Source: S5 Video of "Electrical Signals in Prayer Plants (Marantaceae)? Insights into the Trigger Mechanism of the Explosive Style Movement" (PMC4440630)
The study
In prayer plant flowers the style is held in a hooded staminode and curls up rapidly when a pollinator deflects the trigger appendage. The authors use mechanical, chemical and electrical stimulation and extracellular voltage recording to ask how this movement is released.

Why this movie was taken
It documents the electrical stimulation test. According to the caption, impulses are applied to the midrib of a Venus flytrap (Dionaea muscipula), used as a reference plant, and to the style of Donax canniformis (dissected style with hooded staminode). Impulses come from a 9 V battery switched by hand, positive and negative; for the flowers, a minutien needle on the upper style surface is the electrode and the circuit is closed at the ovary side. Ordinary colour video, no fluorescent markers. The opening frame shows a flytrap with a needle between the lobes and the label "red LED indicates electric impulse". The last frame is nearly black. No clock or scale bar is visible in the two frames checked; timing and playback speed are not stated.

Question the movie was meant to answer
Does either plant organ move when an electric impulse is given, and if so, when relative to the impulse?

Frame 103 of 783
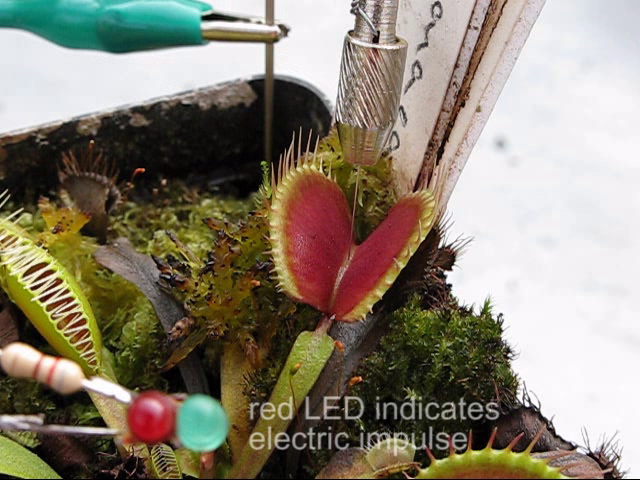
The Venus flytrap leaf is set and waiting: its two lobes stand apart along the midrib, their marginal teeth are not interlocked, and the needle already resting at the midrib has not set it off. A neighbouring trap with its teeth meshed shows the closed state.

The trap is a modified leaf blade carried on a flat, photosynthetic petiole, with the midrib joining the lobes. From other work, bending a trigger hair on the inner surface opens mechanosensitive channels, and the resulting receptor potential fires an action potential, carried by calcium entry and anion and potassium efflux, that spreads across both lobes. Usually two such signals within about half a minute are needed. Water shifts and turgor changes then probably alter the strain between the inner and outer tissue layers, so the lobes flip from outwardly bowed to inwardly curved, releasing stored elastic energy.

The experiment bypasses the hairs and asks whether current passed into the midrib can depolarise excitable cells enough to start the same sequence. The flytrap is therefore the positive reference for the *Donax* style, whose trigger may or may not be electrical. The indicator LED looks unlit, so this is probably the resting state between or before impulses.

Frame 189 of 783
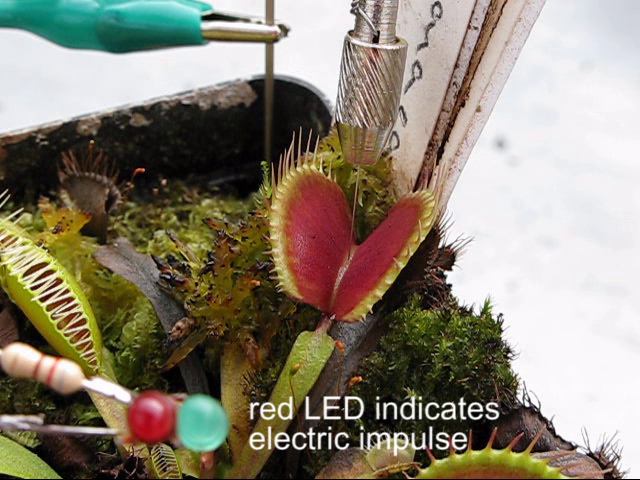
The trap has now received a current pulse and has not closed. The indicator was lit from about frame 175 to 185 and dark by 187, so current flowed for roughly 11 or 12 frames, while the lobes kept the same gape, the marginal teeth stayed apart and the lobe curvature did not change. The plant was also still before the pulse, so neither the needle nor the waiting time is setting off movement.

Two explanations fit. The pulse may have been too weak, too short or of the wrong polarity to bring the excitable cells to threshold. Or it fired one action potential that was not enough by itself: in hair-stimulated traps, a first signal raises cytosolic calcium, which decays over tens of seconds and acts as a short memory, so a second signal soon after releases closure. Other work that injected charge likewise finds that small charges can add up (PMC7351144). The film shows no voltage, so it cannot separate these, and only two or three frames have passed since the current stopped, so a delayed response is still possible.

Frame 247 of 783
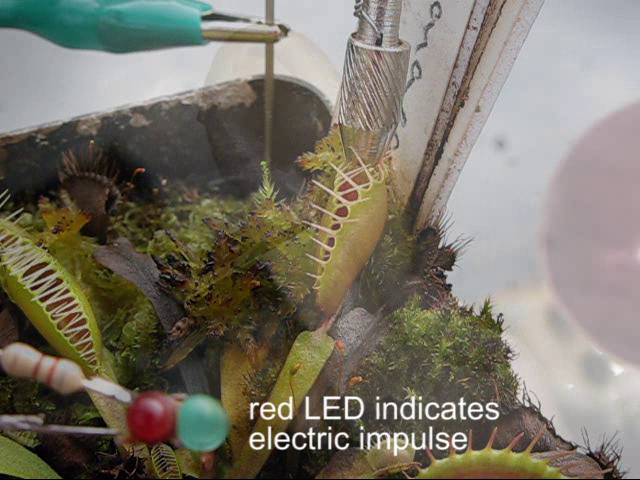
The flytrap has snapped shut after a short delay. The lobes began to swing inward at about frame 191, some 16 frames after the pulse began and about 5 after it ended. One lobe was blurred by its speed by 195, most of the swing was over by 201, and the marginal teeth had crossed by about 208. The gap narrowed a little more until roughly 213, and after that the trap barely moved. A lag, a fast swing of about ten frames and then a near stop fit excitation followed by elastic release: ion and water shifts probably load the lobes until they pass an instability and flip. The visible lobe now bulges outward, as expected once its curvature has reversed.

No second pulse is visible, so the single pulse at frames 175–185 probably sufficed, though a very brief flash could have been missed. The film shows no action potential, so excitation is inferred.

Gaps remain between the teeth: this is capture, not the tight seal. In other work, sealing needs further signals from struggling prey (PMC7351144). The haze is a fade into the next scene.

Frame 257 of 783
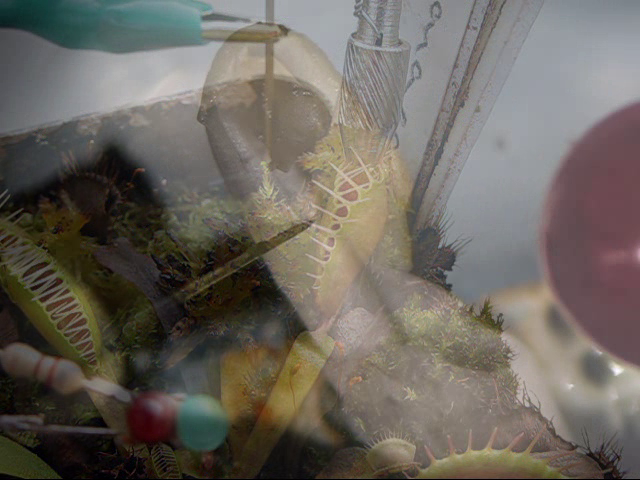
The trap stays in its captured state: through the dissolve, the lobes keep the same curvature and the marginal teeth keep the same gaps. This stability fits lobes that have flipped into a second stable shape and need no continuing stimulus to stay there. In other work, reopening takes many hours and involves slow growth and turgor change, so none would be expected here.

The pale, curved floral tissue emerging through the blend is probably the *Donax* style with its hooded staminode. Its growing visibility is the scene change, not movement of the organ, and its resting posture cannot yet be judged.

The next test separates two ideas. If excitable cells release the style, a pulse might make it curl, as one apparently closed the trap. If the style is held under mechanical tension and deflecting the trigger appendage simply unbalances it, current alone may do nothing.

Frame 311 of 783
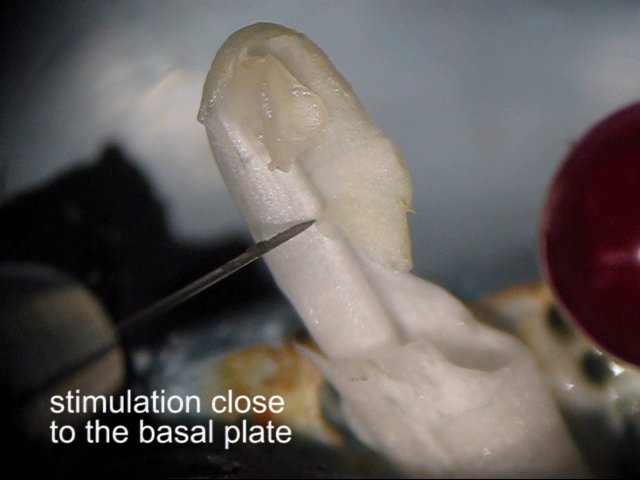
The *Donax* style is still set and unreleased, confirming the tentative identification in the last note. Its pale shaft runs nearly straight from the floral base up to the hooded staminode, with its tip region under the hood, and it keeps this posture after the scene change. The needle on its upper surface has not made it curl, so this steady contact is not enough to trigger it here. The dark indicator suggests that no impulse has been given yet, making this the baseline.

In other work on this family, the style is held in the staminode under tension, and deflecting the trigger appendage lets it curl in a fraction of a second. The restraint probably remains intact here. According to the label, current will enter near the basal plate, probably the part of the staminode bordering the style. Local excitability there could release the curl. If release is mainly mechanical, the style should stay straight.

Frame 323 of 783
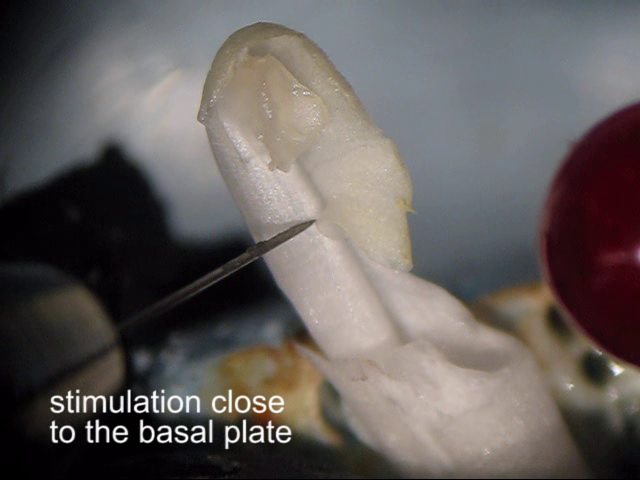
The *Donax* style has now received an impulse and has not released. The indicator began to glow by frame 313, stayed bright through about frame 319 and was dark again by frame 323. Throughout, the shaft stayed straight at the needle and the style head kept its place under the hood. The slight flush of the tissue during the pulse is LED light, not a physiological change.

In other work, a mechanically triggered style finishes its curl in a fraction of a second, so a style freed during the pulse should probably have begun to bend. Its stillness means that current near the basal plate did not immediately undo the restraint. That favours mechanical release, but only weakly: the flytrap also stayed open for at least 14 frames after its pulse, and only about 10 have passed here since onset. Subthreshold current or the wrong polarity could also explain the silence, and nothing yet shows that this dissected style can still curl.

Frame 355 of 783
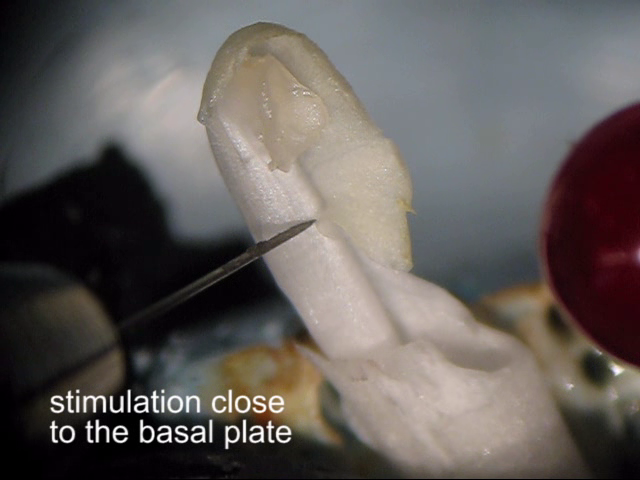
The *Donax* style stays set, and a delayed release now looks less likely. Between frames 323 and 355 the shaft remains straight at the needle, the style head keeps its place under the hood, and the indicator shows no further impulse. About 42 frames have passed since the pulse began near frame 313. The flytrap needed about 33 from its pulse to having its teeth crossed, so the style has outlasted that lag, provided both scenes play at the same speed, which is not stated.

If the current did excite cells near the basal plate, any ion and water movement that followed was not enough to bend the style visibly or free it from the staminode. This strengthens the mechanical reading a little: the style probably stays balanced under tension until something deforms its restraint. Too little current, the wrong polarity or an insensitive site remain possible, and only a later curl would show that this dissected style is still able to move.

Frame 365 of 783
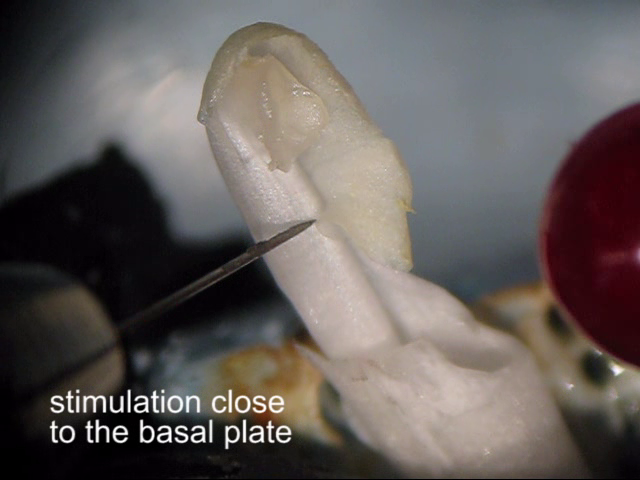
The *Donax* style has now received a second impulse and again has not released. The indicator was lit by frame 357, still bright at frame 363 and dark by frame 365. The shaft stayed straight at the needle, and the style head kept its place under the hood, with no partial bending or slippage.

This repeat begins to test summation. In flytraps, other work shows that a second signal can add to the trace left by a first. Here, two pulses about 44 frames apart produced no visible response, so the idea that one pulse was simply not enough loses some ground. The silence fits a style held by mechanical balance, with no excitable step that current at this site can release. The second pulse may have had the opposite polarity, but the film does not show this.

Only a few frames have passed since this pulse ended, so a lagged response remains possible. The style's ability to curl is also still unproven.

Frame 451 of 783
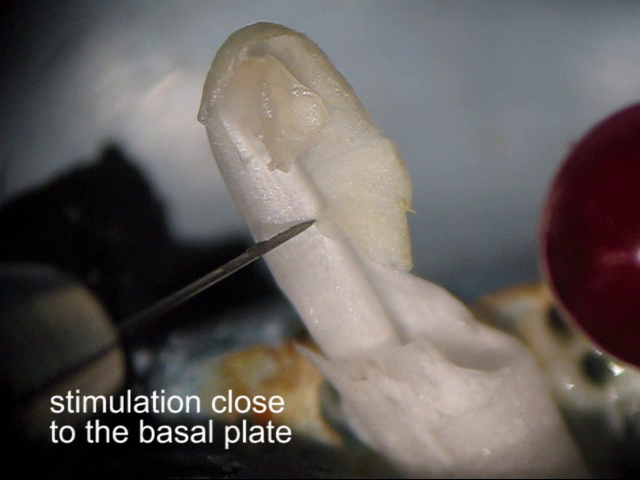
The *Donax* style stays set through the whole lag after its second impulse, and now through a train of further ones. The indicator stayed dark from frame 365 to 411, and by then about 54 frames had passed since the second pulse began, against the roughly 33 the flytrap needed to cross its teeth, if playback speed is the same. Six more impulses then followed, beginning at about frames 413, 423, 429, 435, 441 and 447, each only a few frames long. Through all of them the shaft stayed straight at the needle and the style head kept its place under the hood, without bending or slipping.

The train is a stronger test of summation than the first two pulses: five of its impulses came about six frames apart, so any raised calcium or partial depolarisation had little time to fade between them. It has not built up to release. Nor is there a visible creep, which a slow loss of turgor in the style or its restraint might cause. The tissue probably stays locked by its mechanical balance. The last impulses are too recent to exclude a delayed response, and this style's ability to curl remains unshown.

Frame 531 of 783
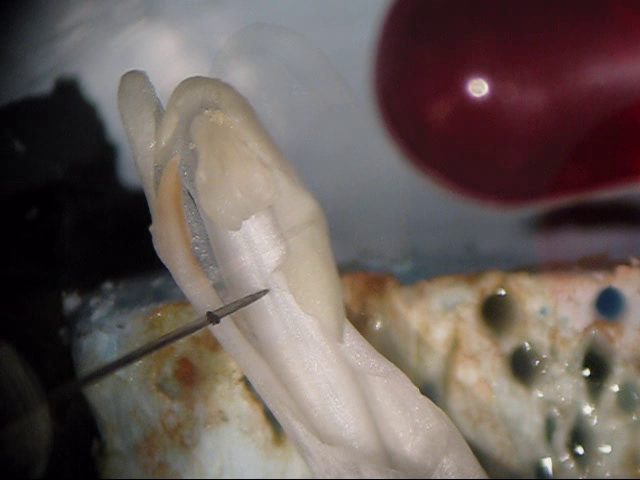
The first *Donax* style has stayed locked through the rest of its test. The train of brief impulses went on, with six more beginning at about frames 453, 459, 465, 473, 481 and 487, followed by a longer one from about frame 493 that was still on when the scene began to dissolve near 505. The shaft stayed straight and the head stayed under the hood throughout. By then about 90 frames had passed since the train began at 413, so its early impulses had outlasted the flytrap's lag, although later ones kept overlapping that wait. Repeated current at this short spacing did not build up to a release, which further weakens summation at this site, though the dose remains unknown. The lag of the last, longer impulse is cut off by the scene change.

The film then moves to what is probably a second flower or dissection, with an extra lobe of floral tissue left beside the style, perhaps another part of the staminode whorl. Its style is also set: the shaft is straight and the head sits under the hood, with the needle on its surface and the indicator dark. A new preparation, and perhaps a new electrode site, tests whether the silence was peculiar to the first flower. The changed outline is the dissolve, not release.

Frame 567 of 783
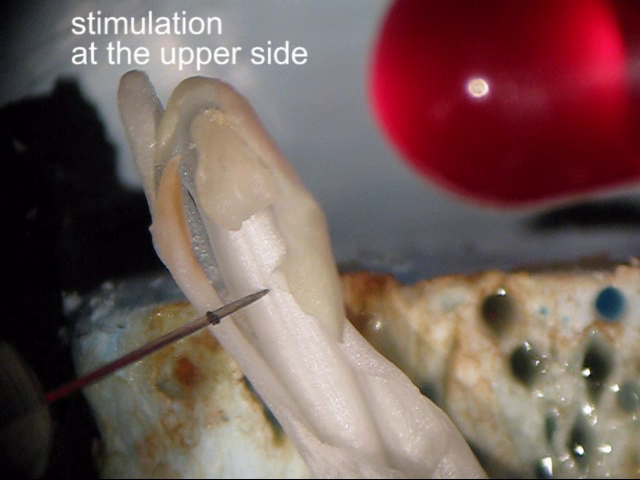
The second *Donax* style is now receiving current at its upper side, a site the label confirms, and it has not released so far. Before the impulse the style stayed set with the needle already on it, so contact alone again did not trigger it. The indicator was dark at frame 555, lit by 557 and still lit at 567, while the shaft kept its line and the head its place under the hood. The flush along the hood is LED light.

The new site matters because curling requires the style's two faces to change length relative to each other. In other work on the family, the upper epidermis is stretched before release, and porous, air-spaced tissue has been linked to rapid water uptake on the lower side (PMC6309734). If upper-side cells could start such a change electrically, current here should act close to the motor tissue. None is visible yet, but the pulse is still running, and a flytrap-like lag would reach well beyond this frame.

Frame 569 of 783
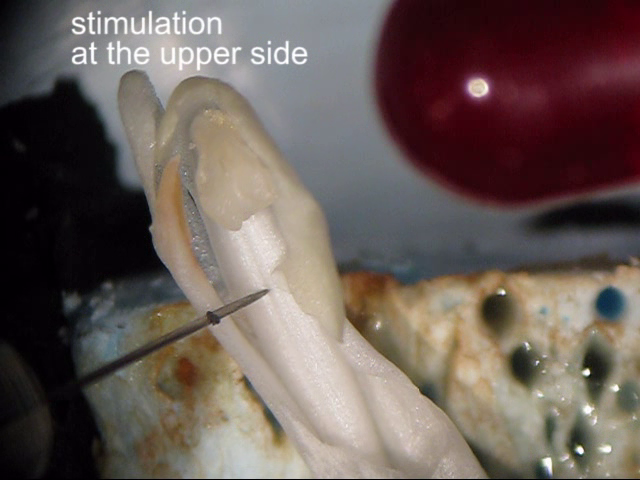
The second *Donax* style has come through its first visible upper-side impulse without releasing. The indicator was lit from about frame 557 to 567 and dark by 568, so current flowed for about 11 frames, much as long as the pulse that preceded the flytrap's closure. Across the switch-off, the shaft stayed straight at the needle and the head kept its place under the hood.

Both the current and its interruption therefore failed to cause an immediate curl. The interruption matters because some excitable cells fire when current stops, as the membrane rebounds from hyperpolarisation. If the upper-side cells were excited either way, that has not yet become a length difference between the style's two faces large enough to bend it.

The silence now extends to a second flower and probably a second site, which fits a mechanically held style. Only a frame or two has passed since the pulse ended, though, so a flytrap-like delay remains open, and this style has not yet been shown able to curl.

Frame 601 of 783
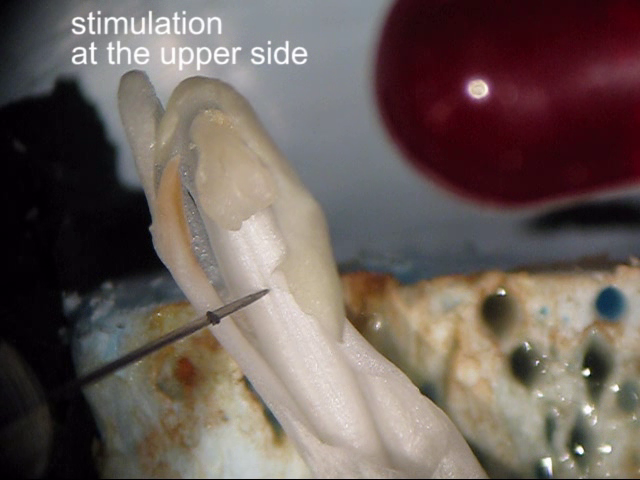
The second *Donax* style has stayed set through the delay that its first upper-side impulse left open. From frame 569 to 601 the shaft remains straight at the needle, the head keeps its place under the hood, and the indicator stays dark, so no further impulse is apparent. About 44 frames have passed since current began at about frame 557, longer than the roughly 33 the flytrap needed to cross its teeth, again assuming equal playback speed.

If the current did open ion channels in upper-side cells, any water movement that followed has not changed the length of one face of the style enough to bend it, even slowly. The first flower behaved the same way, so an insensitive site there is a less likely explanation, and release by mechanical imbalance gains a little. Too small a dose is still possible, and so is a style that can no longer curl.

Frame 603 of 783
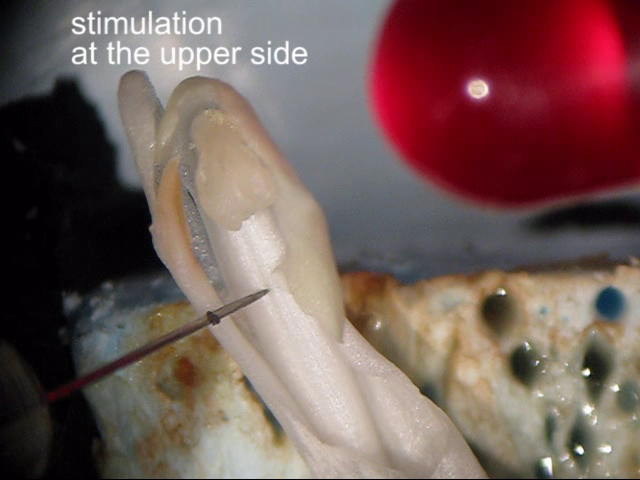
The second *Donax* style is receiving another upper-side impulse and has not released at its onset. The indicator was dark at frame 601 and is lit at 603, while the shaft keeps its line under the needle and the head stays beneath the hood. The warmer tint on the hood is again LED light.

This pulse starts about 46 frames after the first began, so it begins to test summation at this site. If the first pulse left upper-side cells partly depolarised or with raised calcium, the second could carry them over threshold. Switching on the current has not visibly done so. In other work the freed curl itself takes only about 0.03–0.2 seconds (PMC6309734), so release would probably appear as an abrupt change of posture rather than a slow bend. The current has only just begun, however, and any excitation lag is still ahead.

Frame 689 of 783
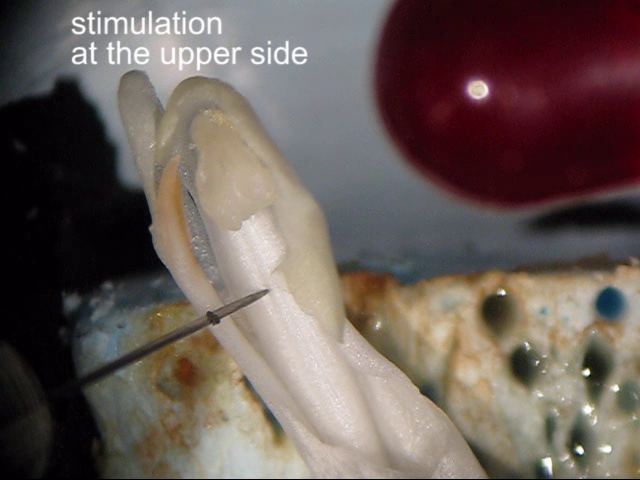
The second *Donax* style has stayed set through a train of upper-side impulses. After the one at frames 603–607, eight more began at about frames 617, 627, 638, 647, 653, 661, 667 and 679, most lasting only about three to five frames, and the indicator was dark again by 685. Through all nine the shaft stayed straight at the needle and the head stayed under the hood, with no visible creep toward a curl.

Onsets six to fourteen frames apart leave little time for a trace of depolarisation or calcium to fade, so summation at the upper side loses ground. About 86 frames have passed since the train began, well past the flytrap's lag at equal playback speed, although no single pulse in it had a clear wait of its own and the latest is only about ten frames old.

The circuit closes at the ovary side, so current should run down through the style. Some probably bypasses the cells through wet walls, leaving membranes little depolarised. An unreleased mechanical restraint remains the simpler reading, though this style's ability to curl is still unshown.

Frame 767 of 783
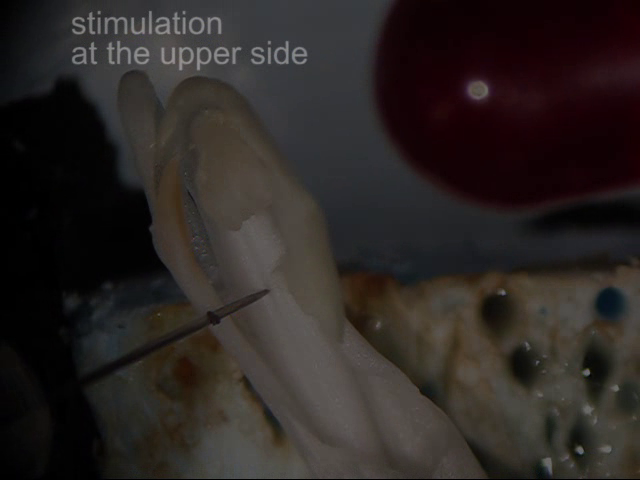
The second *Donax* style is still set in the closing fade, having stayed unreleased through a longer impulse and another train of short ones. The indicator was lit from about frame 691 to 705, roughly 15 frames, and then lit again in six shorter impulses beginning at about frames 711, 721, 727, 735, 742 and 755, the last ending near 761. The shaft kept its line and the head its place under the hood throughout, now about 76 frames after the onset at 691.

The impulse at 691–705 outlasted the roughly 11-frame pulse that preceded the flytrap's closure, so too short a pulse is a less likely reason for the silence, although the current's strength across the cell membranes is unknown. The contrast is therefore clear: the flytrap closed after one visible pulse, whereas neither style moved after more than a dozen. The style probably holds stored tension that its staminode keeps in balance, and bending the trigger appendage upsets that balance without needing an action potential. No mechanical release has been shown for these styles, so their ability to curl remains unproven.

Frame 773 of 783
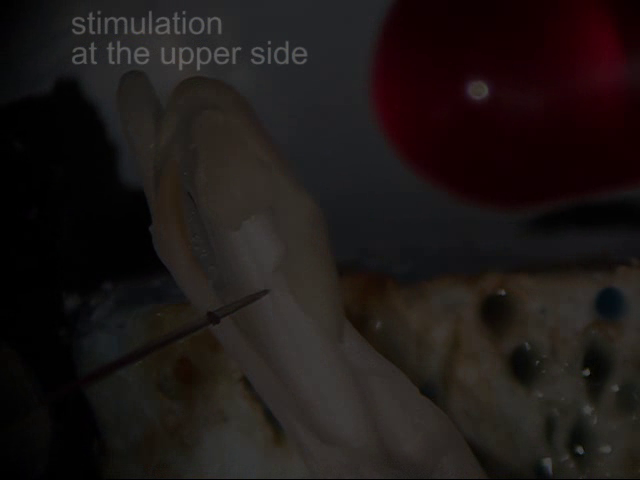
The second *Donax* style is receiving yet another impulse as the film fades, and it has not released. The indicator was dark at frame 767, lit by 768 and still glowing at 773, dimmed mainly by the fade. Across this onset the shaft stays straight at the needle and the head stays under the hood, so switching on the current again causes no immediate curl. Only ten frames remain, so a flytrap-like lag cannot be followed, and this pulse adds little to the earlier ones.

In other work on the family, the curl is irreversible (PMC6309734), giving each flower one chance to exchange pollen with a visitor. A style that gives way only when its trigger appendage is deflected would probably be protected from spending that chance on stray electrical signals. That fits the stillness here but is not proved by it.

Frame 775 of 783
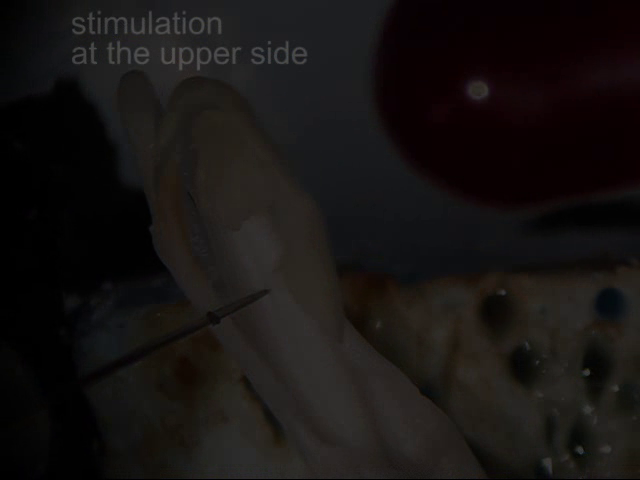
The second *Donax* style has come through the end of this impulse without releasing. The indicator was glowing at frame 773 and is dark at 775, more than the fade alone explains because the floral tissue dimmed far less. Current therefore flowed for about six frames from 768. Across the switch-off the shaft stays straight under the needle and the head stays beneath the hood.

As after the first upper-side impulse, neither starting nor stopping the current gave an immediate curl, so a rebound excitation strong enough to free the style again did not appear. A delayed response cannot be judged in the eight frames left. The isolated impulses near frames 313, 357 and 557 therefore carry the evidence on delay, because each was followed by a pulse-free wait longer than the flytrap's lag. The style's stored tension probably remains balanced by the staminode, although too little current reaching the cell membranes is still possible.

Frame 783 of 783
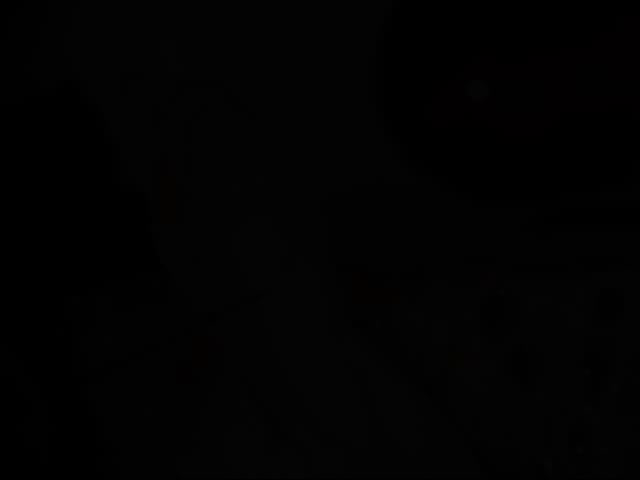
The second *Donax* style reaches the end of the film still set, and current is being applied again almost to the last frame. The indicator, dark at frame 775, glows once more from about 777 to 781 through the fade. The shaft keeps its line under the needle and the outline of the hood is unchanged through 781, with only a faint matching outline left at 783. A freed style would probably have made a large, abrupt change in this outline, though a small slip of the head could no longer be seen.

Only about six frames have passed since this impulse began, and about 15 since the one before it, fewer than half the flytrap's lag, so this stillness excludes just a quick response. The film's answer rests on the earlier impulses: the flytrap closed after a delay, whereas two *Donax* styles stayed put. That fits tension released by mechanical deflection rather than by an action potential. It does not show that the style lacks electrical signals, only that current delivered this way did not release the movement.

